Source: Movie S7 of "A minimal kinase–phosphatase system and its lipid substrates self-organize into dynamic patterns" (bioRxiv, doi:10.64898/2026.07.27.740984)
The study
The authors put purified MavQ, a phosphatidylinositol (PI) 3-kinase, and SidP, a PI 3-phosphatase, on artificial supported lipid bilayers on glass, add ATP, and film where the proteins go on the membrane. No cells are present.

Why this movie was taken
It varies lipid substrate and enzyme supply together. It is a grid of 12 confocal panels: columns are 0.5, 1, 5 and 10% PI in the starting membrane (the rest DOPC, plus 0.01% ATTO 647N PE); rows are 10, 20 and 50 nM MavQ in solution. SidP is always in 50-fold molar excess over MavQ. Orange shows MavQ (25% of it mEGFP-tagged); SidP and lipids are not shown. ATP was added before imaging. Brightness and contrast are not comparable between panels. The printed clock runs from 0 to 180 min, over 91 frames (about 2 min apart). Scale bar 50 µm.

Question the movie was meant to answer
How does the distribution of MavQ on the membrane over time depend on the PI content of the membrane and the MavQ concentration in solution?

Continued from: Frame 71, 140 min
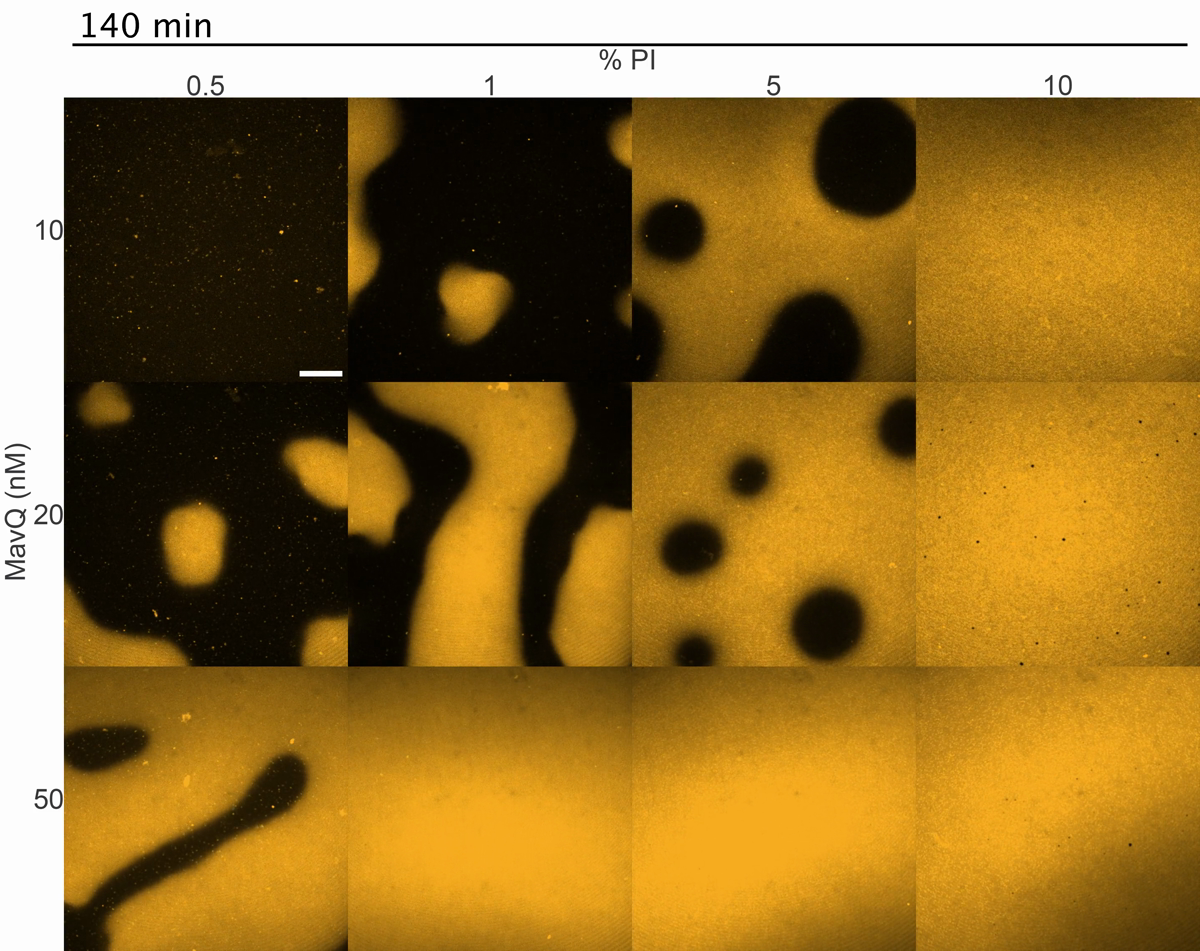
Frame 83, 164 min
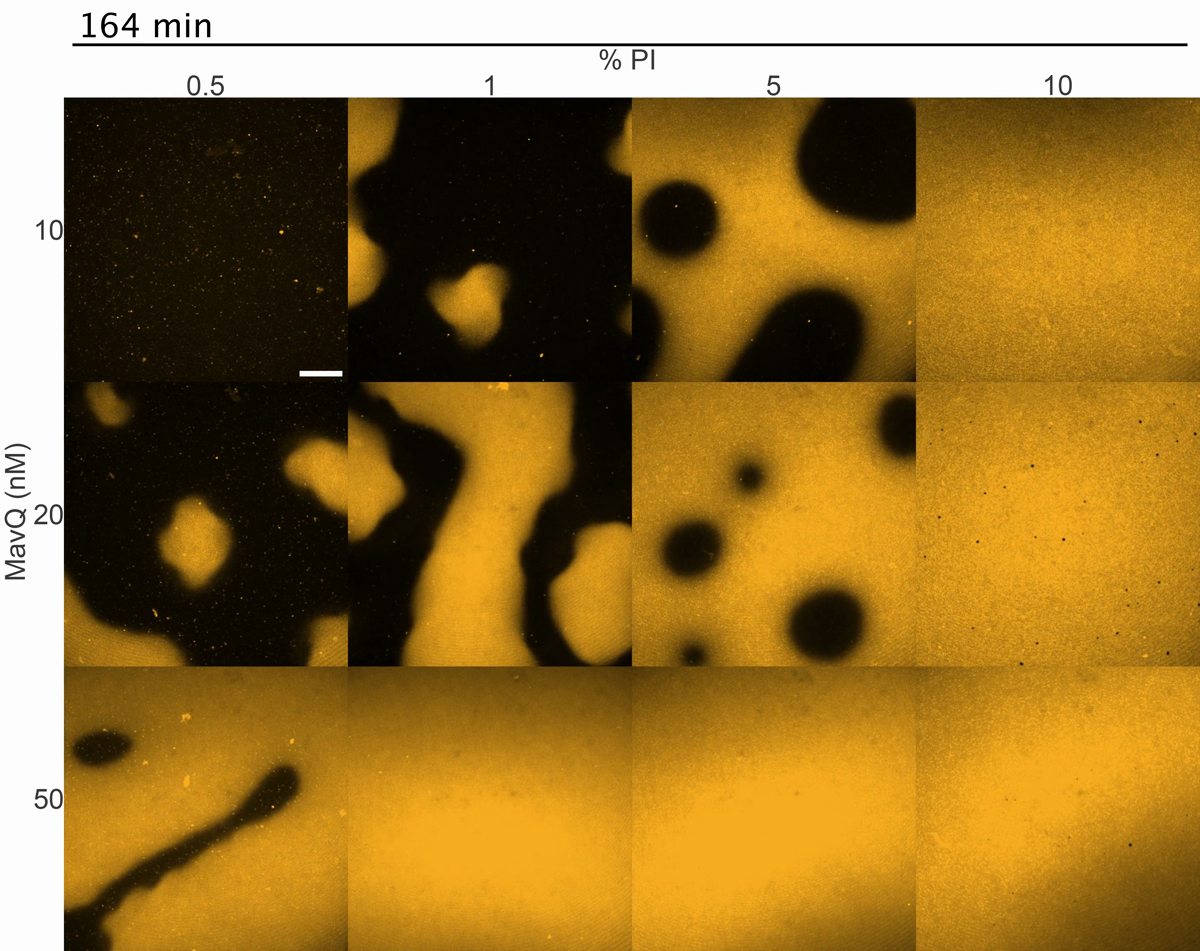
MavQ domain edges are now themselves active, in two different ways. At 1% PI and 10 nM, the island keeps its size while three deepening, diffuse lobes turn steadily clockwise, a third of a turn every 14 min and so a full circuit in about 42 min. Recruitment probably leads at each lobe while delayed SidP clears its trailing side. A companion movie with labelled SidP supports this: SidP travels with MavQ, but at equal MavQ level it is richer on retreating edges than on advancing ones. Nearby, a MavQ-poor hole opens within a larger domain by 144 min and splits it by 152 min; a diffuse MavQ thread rejoins the halves by 164 min.

At 0.5% PI and 20 nM, the central island becomes four-lobed, but its lobes and notches swap places every few minutes without a steady rotation, like a standing wave of the edge. The 1% PI band edges ripple too, so line-tension-like smoothing no longer describes these edges. At 0.5% PI and 50 nM, the channel margin becomes scalloped as gaps narrow.

At 5% PI, 10 nM holes still widen, the round one from roughly 80 to 95 µm, but more slowly. At 20 nM the small holes shrink while the largest barely changes, supporting an effect of edge curvature. Filled membranes change little.

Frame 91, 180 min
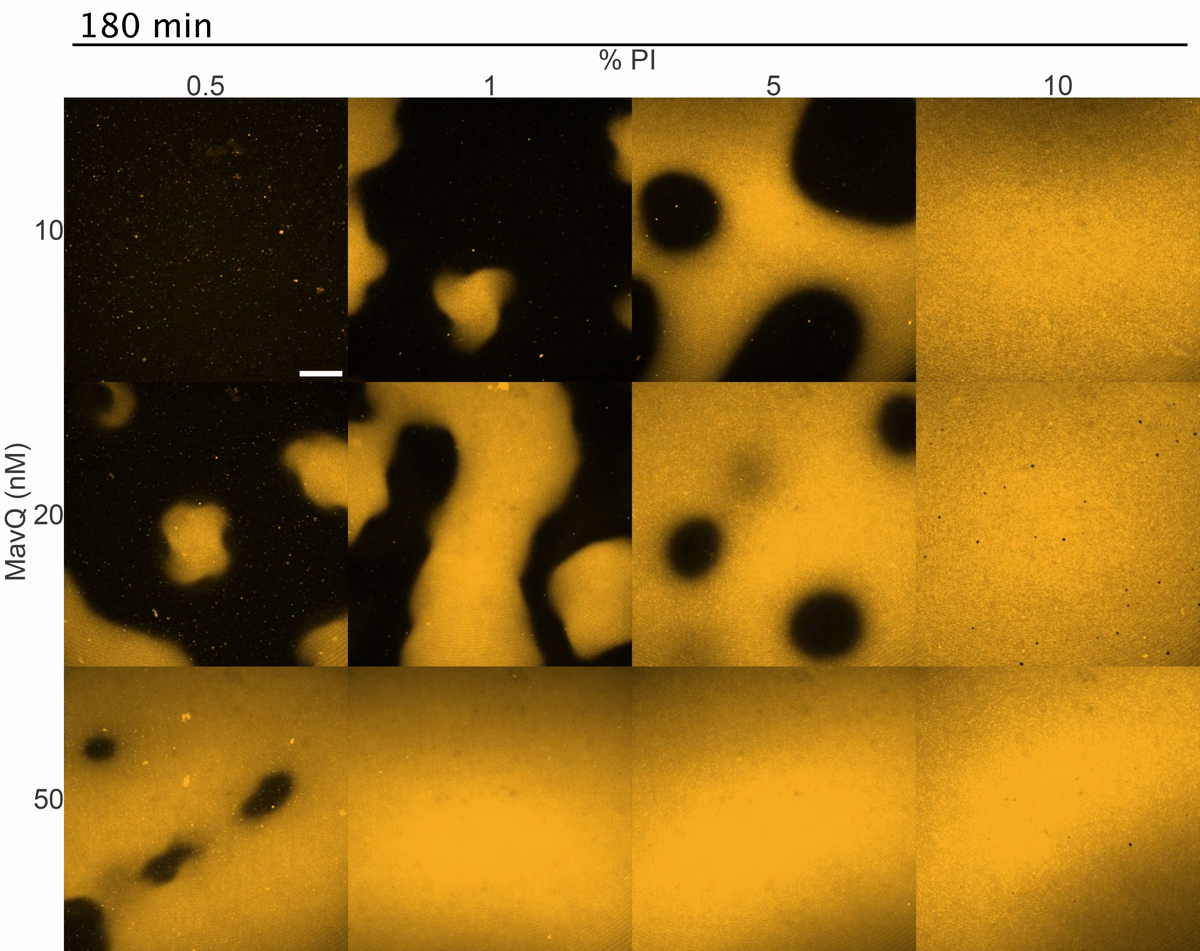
MavQ recruitment and SidP clearance probably still cycle after three hours. At 1% PI and 10 nM, the three-lobed island turns clockwise by about one lobe spacing in 14 min, back to nearly the same outline. This unchanged pace suggests ATP there is not running out. At 0.5% PI and 20 nM, the four-lobed island's lobes and notches keep exchanging places, returning to the same arrangement after about 10 min (170 to 180 min). A neighbouring island loses about 40% of its visible area and ends hollowed into a crescent at 178-180 min, probably through SidP clearing behind its edge.

Elsewhere recruitment closes gaps. At 1% PI and 20 nM, a diffuse MavQ lobe bridges two domains by about 172 min and seals the channel's end. At 0.5% PI and 50 nM, the channel breaks from 172 min into shrinking beads. At 5% PI and 20 nM, the two smallest holes fade as they fill while the largest persists; at 10 nM, holes barely widen. At 10% PI and 10 nM, the filled membrane's MavQ signal rises a little more.

Across the grid, more PI and MavQ favour uniform coverage; less of both leaves active domains, or none.

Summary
MavQ makes PI3P from PI using ATP, and SidP reverses this. Earlier work indicates that MavQ binds its product, so bound kinase recruits more, while SidP inhibits with a delay. At 0 min, MavQ was organised only as faint patches at 5-10% PI; at 10% PI these became spreading pulses with cleared centres by 2 min, and at 10 nM MavQ had gone by 4 min before returning. By 22 min, MavQ fronts, islands and labyrinths had formed on most membranes. Coverage became near-uniform at 50 nM by 18 min (10% PI), about 22 min (5%) and about 60 min (1%), and at 10% PI by about 32 and 42 min with 20 and 10 nM. Filled membranes then kept gaining MavQ signal for an hour or more. At lower PI and enzyme, domains advanced, stalled, hollowed or fused. From about 92 min, holes at 5% PI and 10 nM widened again while the remaining sheet brightened and total signal held, whereas gaps at 0.5% PI and 50 nM kept closing. Some domain edges still rotated or rippled at 180 min, so kinase and phosphatase probably still cycled there.

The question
PI content and MavQ supply jointly set how far MavQ recruitment spreads. With 10% PI, or with 50 nM MavQ at 1% PI and above, MavQ passes through patterns to near-uniform coverage (22, 44 and 68 min). At 0.5% PI and 50 nM, gaps close slowly and about 6% of the field remains open at 180 min. With 0.5-1% PI and 10-20 nM, MavQ stays in active domains, from about 12% of the field (1%, 10 nM) to 58% (1%, 20 nM), or leaves the field (0.5%, 10 nM). At 5% PI with 10-20 nM, MavQ-rich sheets retain holes, which can widen (140 and 180 min). More MavQ mostly speeds filling and favours gap closure; at 0.5% PI fronts ran at about 8 µm/min with 10 and 20 nM but 23 µm/min with 50 nM. The movie answers the overall trend clearly but the mechanism only partly: SidP rises with MavQ, SidP and lipids are unseen, each condition has one field, and brightness cannot be compared between panels. A companion control helps: without SidP, MavQ coats the membrane evenly, so patterning needs the phosphatase.

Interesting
1. At 1% PI and 10 nM, three lobes turned clockwise around an island of nearly constant size, a full turn in about 42 min, whereas at 0.5% PI and 20 nM a four-lobed edge exchanged lobes and notches in place. These could be travelling and standing forms of one edge instability. I am confident of both motions, less of the cause. A companion movie shows SidP relatively richer on retreating edges; imaging SidP and a PI3P probe together on such islands should show PI3P leading and SidP trailing each rotating lobe.

2. At 5% PI and 10 nM, holes widened from 92 min while the MavQ sheet brightened and total signal stayed level, so MavQ may condense into fewer, denser regions rather than being cleared. At 20 nM, small holes filled late while the largest persisted, as if a critical hole size existed. Confidence is moderate, with few holes. Patterned bilayers with holes of set sizes, with ATP regenerated and calibrated MavQ density, would test it.

3. At 0.5% PI and 10 nM, a domain entered at about 64 min, advanced as a head with a tail, then thinned and slid out of the field, leaving no organised MavQ from 124 min. The membrane may be excitable, with rare nucleation. Confidence is moderate, since the origin and fate lay outside the field. Seeding local PI3P and imaging wider areas would separate failed nucleation from failed propagation.

